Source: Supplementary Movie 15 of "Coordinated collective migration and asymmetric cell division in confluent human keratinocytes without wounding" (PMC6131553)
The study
The authors grow confluent sheets of HaCaT cells, a human epidermal keratinocyte line, withdraw and restore serum, and film how the cells move and divide. They also ask how cell components are passed on to daughter cells.

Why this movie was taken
It belongs to the part on PML bodies, protein compartments found mainly in the interphase nucleus. Live HaCaT cells stably express EYFP-PML1 (green, marks PML bodies) and mCherry-Histone H2B (red, marks chromatin). No drug treatment is mentioned for this movie; whether these cells were serum-starved and re-stimulated is not stated in the text available. It is a single-panel confocal time-lapse; the live confocal method used projections of z-stacks of 8 to 12 images with a 40x oil lens. The printed clock runs from 0 to 160 min over 81 frames, which works out at about 2 min per frame. No scale bar is visible in the frames shown.

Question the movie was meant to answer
Where are PML bodies relative to the chromatin as a cell goes through division, and how are they distributed between the two daughter cells?

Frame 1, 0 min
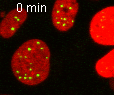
These keratinocytes are all in interphase, with PML bodies held inside intact nuclei. PML protein assembles into these membraneless compartments, with SUMO modification helping to recruit partners such as SP100 and DAXX, and they are linked to stress responses, transcription and genome maintenance. They normally sit between chromatin domains, which limits their movement. In other cells, mitosis strips PML of much of its SUMO and many partners, and the bodies coalesce into fewer aggregates that are largely left out of the new nuclei and persist in early G1 cytoplasm [PMC6721746]. The movie asks whether that happens here, and how evenly two daughters share the aggregates.

H2B fills smooth-edged nuclei without separate chromosomes, and the distinct EYFP-PML1 foci lie within those outlines, with none evident in the cytoplasm. The largest fully visible nucleus holds about 15 foci of varied size, a neighbour about ten and an elongated one only three, so cells start with different PML inventories. The large, rounded nucleus may be in G2 and is a plausible candidate to divide, but size alone cannot establish that. Two nuclei have much stronger H2B signal, probably from higher reporter expression. About eight and three PML foci can still be resolved in the parts of them in view, roughly a third as bright as elsewhere, though the saturated H2B may hide or dim some.

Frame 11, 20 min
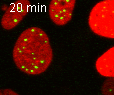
The candidate cell is still in interphase. It keeps its full PML inventory: all of the roughly 15 foci can be matched to those at the start, with no clear lasting fusion, loss or escape into the cytoplasm. The foci travel largely as a set while the nucleus becomes more egg-shaped and turns by about 20 degrees, which fits bodies confined by surrounding chromatin. Small changes in spacing probably combine local jiggling with nuclear deformation, and the brief dimming or near-merging of individual foci reverses.

The nuclei shift by different amounts, this one most and the lower strongly H2B-positive one hardly at all, so stage drift alone cannot explain the motion. Cell movement in the sheet and cytoskeletal forces on the nuclei probably contribute. The graininess of H2B in the candidate is essentially unchanged since the start and no separate chromosomes are resolved, so there is no sign yet of condensation. PML aggregation has not visibly begun either.

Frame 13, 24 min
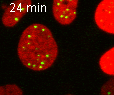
The candidate cell is still not visibly in mitosis. H2B is slightly mottled but resolves no chromosomes and keeps a smooth edge, so the nucleus appears intact, with no sign of its PML bodies escaping into the cytoplasm. The nucleus moves and turns another 6–8 degrees or so, and nearly all its PML foci follow, keeping their neighbour relationships. That fits bodies embedded in a chromatin meshwork that rotates as a unit, probably through cytoskeletal forces on the nuclear envelope.

One close pair near the nuclear edge now appears as a single focus with a faint shoulder. Its members may have come together, or one may have dimmed or shifted in depth. Several other small foci also fade, so this is not yet convincing fusion.

Most nuclei shift in the same general direction, which could include stage drift, but the elongated nucleus moves little and the dim one the opposite way, so cell or nuclear movement must contribute.

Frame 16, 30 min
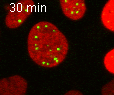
The candidate cell remains in interphase: H2B is still grainy and smooth-edged, with no chromosomes resolved and only a slight rise in graininess that a neighbouring nucleus shares, so this is not recognizable condensation. The cell's nucleus has turned by roughly 20 degrees, over half of that by 26 min, while moving about a quarter of its width. The PML foci largely turn with it, supporting their confinement by chromatin.

The adjacent nucleus above moves in parallel and turns similarly, but the elongated nucleus barely turns and other nuclei shift by different amounts. Whole-field rotation cannot explain this; local sheet flow or shear, transmitted through cell contacts and the cytoskeleton, probably contributes.

Two pairs of PML foci have drawn closer, one nearly touching, but all four remain distinct. Tilting of the nucleus could shorten their projected spacing, so this is not fusion. At 26 min a small focus separates beside a larger one, then blends back, so the earlier apparent merger remains unproven. No PML foci appear in the cytoplasm.

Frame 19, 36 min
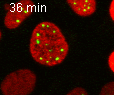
The candidate cell now appears to be entering prophase. By 36 min its H2B has changed from fine grain to coarse patches separated by darker gaps, while neighbouring nuclei stay much smoother, so a focus change shared by the whole field is unlikely. In other cells, CDK1-driven loading of condensin II compacts chromosomes inside the intact nucleus at this stage. Here the outline is still continuous and no PML foci appear in the cytoplasm, so the envelope is probably not yet broken.

The PML inventory falls from about 14–15 resolvable foci to about 12. The close pair near one edge becomes a single focus by 34 min and remains one elongated spot; another pair on the opposite side merges only at 36 min. This may be the first clustering, but overlap is possible. The nucleus turns one way until 34 min, then swings back, and a third pair that had drawn close separates, so some of these spacings probably reflect tilting or deformation.

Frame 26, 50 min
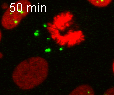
The candidate cell has gone from prophase into prometaphase, confirming the tentative prophase call at 36 min. By 40 min H2B shows thread-like chromosomes in a nucleus deeply indented on one side, probably by microtubules and dynein pulling on the envelope, as in other cells. PML foci are still inside. By 42 min the smooth outline is gone and the first two PML foci lie clear of the chromatin, so the envelope probably broke down between 40 and 42 min. By 44 min the chromosomes form an open ring with arms pointing outward, typical of chromosomes arranged around a forming spindle.

PML bodies are now mostly outside the chromatin. About 12 foci at 38 min become roughly eight at 44 min, seven of them clear of the chromosomes and scattered around much of the ring, then five aggregates at 50 min, two of them lobed. Close pairs forming from 46 min fit clustering, though depth may hide foci. The ring compacts and moves away about three times as far as neighbouring nuclei, leaving the visible aggregates on one side; the last focus on the opposite flank, seen until 48 min, is no longer there at 50 min and may have joined the others or left the imaged depth. Probably the bodies are no longer held by chromatin; this lopsidedness need not predict unequal inheritance, because the division axis is not yet evident.

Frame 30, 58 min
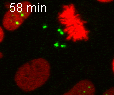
The dividing cell moves from prometaphase toward metaphase: its chromosomes gather into a broad, ragged plate. The central gap shrinks by 52 min and is nearly filled by 54 min; by 58 min the plate appears edge-on, with chromosome arms projecting from both faces. Microtubules and kinetochore motors probably drive this congression, although tilting of a ring toward edge-on could contribute. The sister chromatid sets have not separated.

PML aggregates remain outside the chromosomes and now change spacing much faster than in interphase nuclei. By 56 min one lower focus has either joined its lobed neighbour or left view; the two foci there touch, then part by 58 min. Contact is therefore not proof of fusion, and about five foci remain. In other cells, mitotic PML tethers to early endosomes, so vesicle transport might move them.

The plate now suggests a division axis across its faces. All visible aggregates lie on one side, so inheritance could be quite unequal unless the spindle turns or the aggregates cross.

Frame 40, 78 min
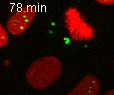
The dividing cell holds in metaphase while its PML aggregates gather. The chromosomes stay in one ragged plate with little rotation and no sister separation over 20 min. The spindle assembly checkpoint may be delaying anaphase until every kinetochore is attached, but kinetochores are unlabelled here.

At 62 min about seven PML foci are resolvable, so the "about five" at 58 min were partly clusters, not fully merged bodies. They form a chain by 64 min, a lobed group by 68 min and one compact cluster by 74 min. At 78 min this is a hooked aggregate whose lobes suggest sticking without complete fusion. In interphase neighbours, PML foci keep their spacing far better, supporting release from chromatin as what permits these collisions.

The outlying focus fades at 72 min and returns, and two faint foci appear by 78 min, probably by moving in depth, so the count is a minimum. One sits near the plate's end, but all clear aggregates remain on one side of the plate; unequal inheritance looks likelier, though unproven.

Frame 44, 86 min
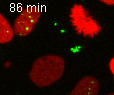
The dividing cell stays in metaphase while its PML aggregates collect further. The small focus near the plate's end brightens by 80 min, supporting a rise into the imaged depth, and then lies just beyond that end, almost level with the plate's plane. It then closes on the main cluster and is no longer separate at 84 min, probably having joined it. By 86 min knobs protrude again, one on the side where it arrived, so these bodies adhere without rounding into one drop, as stiff or gel-like assemblies might; in other cells mitotic PML also aggregates without fusing and exchanges components slowly [PMC6721746]. The other two foci nearly touch at 80 min, then part and stay apart: not every contact sticks.

The plate moves with its neighbours, so sheet flow or drift may carry it. The cluster instead backs away from the chromatin, its gap widening about threefold as it moves out toward the pole side while staying off one end of the plate's face, so it moves independently within the mitotic cytoplasm, perhaps by vesicle transport or cytoplasmic flow.

H2B still shows one plate with projecting arms and no sister separation. The visible PML is again all on the same side by 82 min, keeping unequal inheritance likely.

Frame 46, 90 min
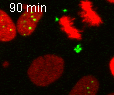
The dividing cell has entered anaphase: its sister chromatids part into two sets after roughly 30 min at metaphase. At 88 min the single plate opens into a wide, frayed mass with a paler centre, probably early sister separation, though tilting could contribute. By 90 min two parallel sets face each other, arms trailing into the gap as kinetochores lead. In other cells, APC/C-driven securin loss frees separase to cut cohesin, and the spindle then pulls the sisters apart; this fast split fits that switch.

The main PML cluster stays intact beyond the nearer set, its lobes shifting without rounding up. As that set moves toward the two small foci, both are displaced within 2 min; one now abuts its end and the other lies off that end, closer to the midzone. Spindle-driven cytoplasmic flow or pushing might move them. None coats the chromosomes.

The axis predicted at 58 min holds, so one daughter will probably inherit most visible PML. The midzone-side focus is less certain, since no furrow is visible.

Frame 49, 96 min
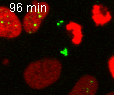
The dividing cell moves through late anaphase, probably into early telophase. Most of the remaining separation of the sister sets occurs by 94 min and then stalls, even slipping back slightly as they curve. Trailing arms draw in, edges smooth, and by 96 min both sets curve with their hollow side facing away from each other, as chromosomes often do around spindle poles. H2B cannot show whether nuclear envelopes are re-forming.

The visible PML collects on the outer side of the nearer set. The main cluster leaves that set's end and moves poleward, changing shape but staying intact. The midzone-side focus also crosses poleward, resolving the doubt at 90 min, while the abutting focus is free by 92 min. These two close steadily but remain separate. Dynein-driven vesicle transport or cytoplasmic flow might move them. None has entered chromatin.

One daughter will therefore probably inherit nearly all visible PML. No focus is detectable beyond the far set at 96 min, but that set touches the edge of the field until 94 min, so bodies behind it could have gone unseen; the furrow is unlabelled.

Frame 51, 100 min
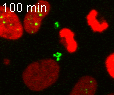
The dividing cell is moving from late anaphase into telophase. Its two chromosome sets become smoother, more compact crescents, but stay dense, so there is no sign of decondensation. Their separation grows by a little under a tenth, mostly after 98 min, so the stall noted at 96 min has ended; late spindle elongation or daughters pulling apart could add this. Both sets also shift together, toward the PML-rich side, while neighbouring nuclei move little, so the cell is probably repositioning as it divides.

The two small PML foci meet by 98 min and still form one elongated body at 100 min after swinging around each other, so they have probably stuck together, though overlap in depth is possible. The main cluster travels with the nearer set but loosens from a compact triangle into linked lobes with gaps, further evidence for adhesion without full fusion. PML still stays outside chromatin, and no aggregate accompanies the far set, so strongly unequal inheritance remains likely.

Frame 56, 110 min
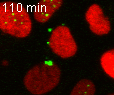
The dividing cell completes telophase and its two daughters enter early G1. Between 102 and 106 min the dense crescents fill out into smooth, evenly grainy nuclei, the PML-rich daughter slightly ahead; its nucleus grows about 1.4-fold in area over those 4 min and is twice its 100 min size by 110 min, and H2B dims as chromatin spreads. Re-formed envelopes and nuclear import probably drive this swelling, though neither is labelled. The centres of the two sets also move about a quarter farther apart by 106 min, through continued elongation, daughters pulling apart or the filling of their outer hollows, and then stop.

PML is not inside either new nucleus. The smaller body reaches the nearer nucleus's edge by 102 min, but by 106 min three foci sit around that edge: two from its apparent breakup and one on the flank that may also derive from it or have risen from depth. That weakens the lasting adhesion suggested at 100 min. They stay at or near the rim through 110 min, perhaps docked at the envelope.

The main cluster stretches, sheds and regains a focus, then compacts while the nucleus moves away. It overlaps a neighbour's nuclear edge in projection, so cell borders are uncertain, but it probably remains in this daughter's cytoplasm. The far daughter still shows no clear PML: inheritance looks almost one-sided.

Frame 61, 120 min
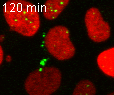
Both early-G1 daughters now appear to be rebuilding nuclear PML bodies. Faint specks appear within the nuclei from about 114–116 min, and by 120 min each nucleus holds several small foci. The far daughter is the telling case: it showed no aggregates to import or to overlap its nucleus in depth, so its foci probably assemble from diffuse or newly made PML as import and SUMO modification resume. The "almost one-sided" inheritance therefore applies only to visible aggregates. Both nuclei keep enlarging modestly as H2B dims, which may also make weak foci easier to see.

In the PML-rich daughter, the focus at the nuclear tip reaches the nuclear edge and overlaps H2B by 120 min; entry or overlap in depth could explain this. The flank bodies repeatedly divide and rejoin, then sit slightly off the rim, weakening the docking idea. The main cluster persists in the cytoplasm, releasing one focus by 120 min. It now lies mostly clear of the neighbour's nucleus, so old aggregates outlast the start of nuclear reassembly.

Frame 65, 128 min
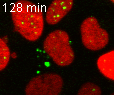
Both early-G1 daughters now hold two PML populations that are not visibly mixing: small new foci inside the nuclei and, in the PML-rich daughter, old aggregates in the cytoplasm. The nuclear foci persist but stay few and much dimmer than those of interphase neighbours, so rebuilding is probably slow, limited by PML import, synthesis or SUMO modification.

The focus at the nuclear tip, which overlapped H2B at 120 min, stands just outside the rim from 124 min and remains there, so the possible entry suggested earlier now looks more like overlap in depth.

The cytoplasmic bodies remain mobile and reversible in contact. The flank foci rearrange from a triangle to a close pair to a short row reaching the nuclear edge. The main cluster takes up a nearby focus by 126 min and compacts, while another stays separate. It sits nearer its own nucleus as the neighbour's recedes, strengthening its assignment to this daughter's cytoplasm.

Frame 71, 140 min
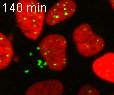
Both early-G1 daughters continue to rebuild their nuclear PML bodies. By 140 min the far daughter has about four clear foci, brighter from 136 min, and its sister has about eight to ten, still mostly dimmer than those of interphase neighbours. A pair in the sister nucleus stays close together throughout, so new bodies are probably already confined by chromatin. Continued import, synthesis and SUMO modification probably feed this growth.

The old cytoplasmic cluster loosens. It sheds a lobe by 130 min, stretches into a chain by 134 min and becomes a group of small lobes with gaps by 138–140 min. One outlying body nears it at 136 min, then departs. Partial disassembly could supply PML to this nucleus, but no loss of total PML is demonstrated.

The tip focus moves from the rim to overlap H2B by 140 min, and a flank body may do the same by 134 min. This reopens the question of entry that the 128 min note leaned against, though the nucleus's indentation also fills in, so overlap in depth remains possible.

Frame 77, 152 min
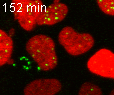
The two early-G1 daughters now diverge in their nuclear PML. The far nucleus turns by roughly 30 degrees and its four main foci turn with it, keeping their spacing, strong evidence that its new bodies are already held by chromatin. They flicker without sustained brightening, so rebuilding there has slowed or paused. The nucleus beside the old aggregates keeps about eight to ten foci, but these go on brightening: their summed signal rises by roughly a quarter to a third while foci in neighbouring nuclei stay steady, so a focus change is unlikely to be the cause. Both daughters' nuclei shift together toward the aggregate side while some neighbours barely move, probably through local sheet flow.

Old cytoplasmic bodies survive about an hour after anaphase onset but keep rearranging: the cluster compacts by 144 min, stretches into a chain, then breaks up by 150 min into pieces forming a loose arc at 152 min. One body leaves the rim by 144 min, while another slides along it without entering, so envelope contact is not enough for uptake. In other work such bodies carry nucleoporins and import factors, move along microtubules and disassemble to feed the nucleus [PMC6721746]; that could explain the gain here, but no transfer is shown. A bright focus near the same end of the nucleus stays over H2B and travels with it, favouring a nuclear position, though imported or newly built remains unclear.

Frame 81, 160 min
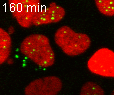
The two early-G1 daughters end the movie with rebuilt nuclear PML bodies, while one still carries the old aggregates in its cytoplasm, about 70 min after anaphase onset. That daughter's nucleus is still gaining PML: the summed signal of its foci rises by about another third from 152 to 160 min and reaches roughly three times its sister's, whose four foci stay level. Its main cytoplasmic cluster keeps fragmenting: the arc becomes a group of separate foci by 156 min, and by 158–160 min these string out along the nuclear flank as the nucleus shifts toward them. Their summed signal is some 10–20% lower than at 130–138 min, which would fit slow disassembly into the nucleus, but saturation, contact and depth leave this unproven. The rim body slides around the tip, sheds small, fainter foci and sits outside at 160 min, so this contact again brings no visible entry.

In that nucleus most foci follow its turn of roughly 10–15 degrees; two draw steadily closer, through local motion or tilting. The far daughter still shows no cytoplasmic aggregate. In this division, then, PML leaves chromatin, visible aggregates pass almost entirely to one daughter, and both nuclei nevertheless rebuild bodies, at least the far one probably from dispersed or new protein.

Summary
PML bodies in interphase are held within chromatin: about 15 foci keep their neighbours as the nucleus turns (0–30 min). At 36 min H2B shows chromosomes condensing, and close PML pairs begin to merge or overlap. The envelope probably breaks down at 40–42 min. The bodies, probably released from chromatin, move faster, collide and gather into lobed aggregates outside the chromosomes. The plate forms by 58 min and splits at 88–90 min; nearly all visible aggregates stay on one side of it. New nuclei expand from 100 to 110 min with the old bodies still outside. From 114–116 min faint foci appear inside both nuclei. They brighten until about 140 min in the far daughter, then level off, but go on brightening to 160 min in the daughter that holds the aggregates. The daughters thus start G1 through two routes: nuclear rebuilding, probably from dispersed or newly made PML, and, in one cell only, carry-over of cytoplasmic aggregates, which break into smaller pieces by 160 min. SUMO changes, import and transport are inferred from other work.

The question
The movie answers clearly for location and only partly for distribution. PML bodies lie inside the nucleus in interphase and prophase (0, 36 min), outside the chromosomes from prometaphase through telophase (44–100 min), and in early G1 both inside the nuclei and in the cytoplasm (120, 160 min). Essentially all visible aggregates go to one daughter; the other shows no clear aggregate, yet has nuclear foci by 120 min and about four at 160 min. Cell borders are unlabelled, so assigning the main cluster relies on its later closeness to that daughter's nucleus, and the far set touches the field edge in anaphase, though later frames show its surroundings free of aggregates. Diffuse PML was not measured, so total protein may be shared more evenly. One division cannot show whether this asymmetry is usual; in migrating keratinocyte sheets PML bodies are reported to favour the daughter at the migrating front [PMC6721746], but the direction of migration is not established here.

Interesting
The aggregate-inheriting daughter rebuilds more nuclear PML: about eight to ten foci against four (140–160 min), with roughly three times the summed signal by 160 min and still rising while its sister's is level. Its cytoplasmic signal falls slightly meanwhile. Old aggregates might supply PML to that nucleus, as recycling of cytoplasmic PML in other work would predict [PMC6721746]. The difference is fairly certain, the cause is not: there is one pair, and depth and saturation affect signal. Photoconverting PML in mitosis and tracking old protein in both nuclei would test this.

Mitotic and cytoplasmic bodies touch, stick and part without rounding up (58–86, 140–160 min). They may be gel-like or solid, or tethered to separate vesicles. The behaviour is fairly certain, the cause is not. Photobleaching, endosome co-imaging and brief microtubule depolymerisation after mitosis could separate these.

A weakly H2B-labelled neighbour shows no clear nuclear PML foci when in view (36, 90, 120, 160 min). It may express little EYFP-PML1, or have few bodies. The absence of foci is fairly certain, but endogenous PML is invisible here. Staining total PML after filming and comparing it with reporter level would decide.

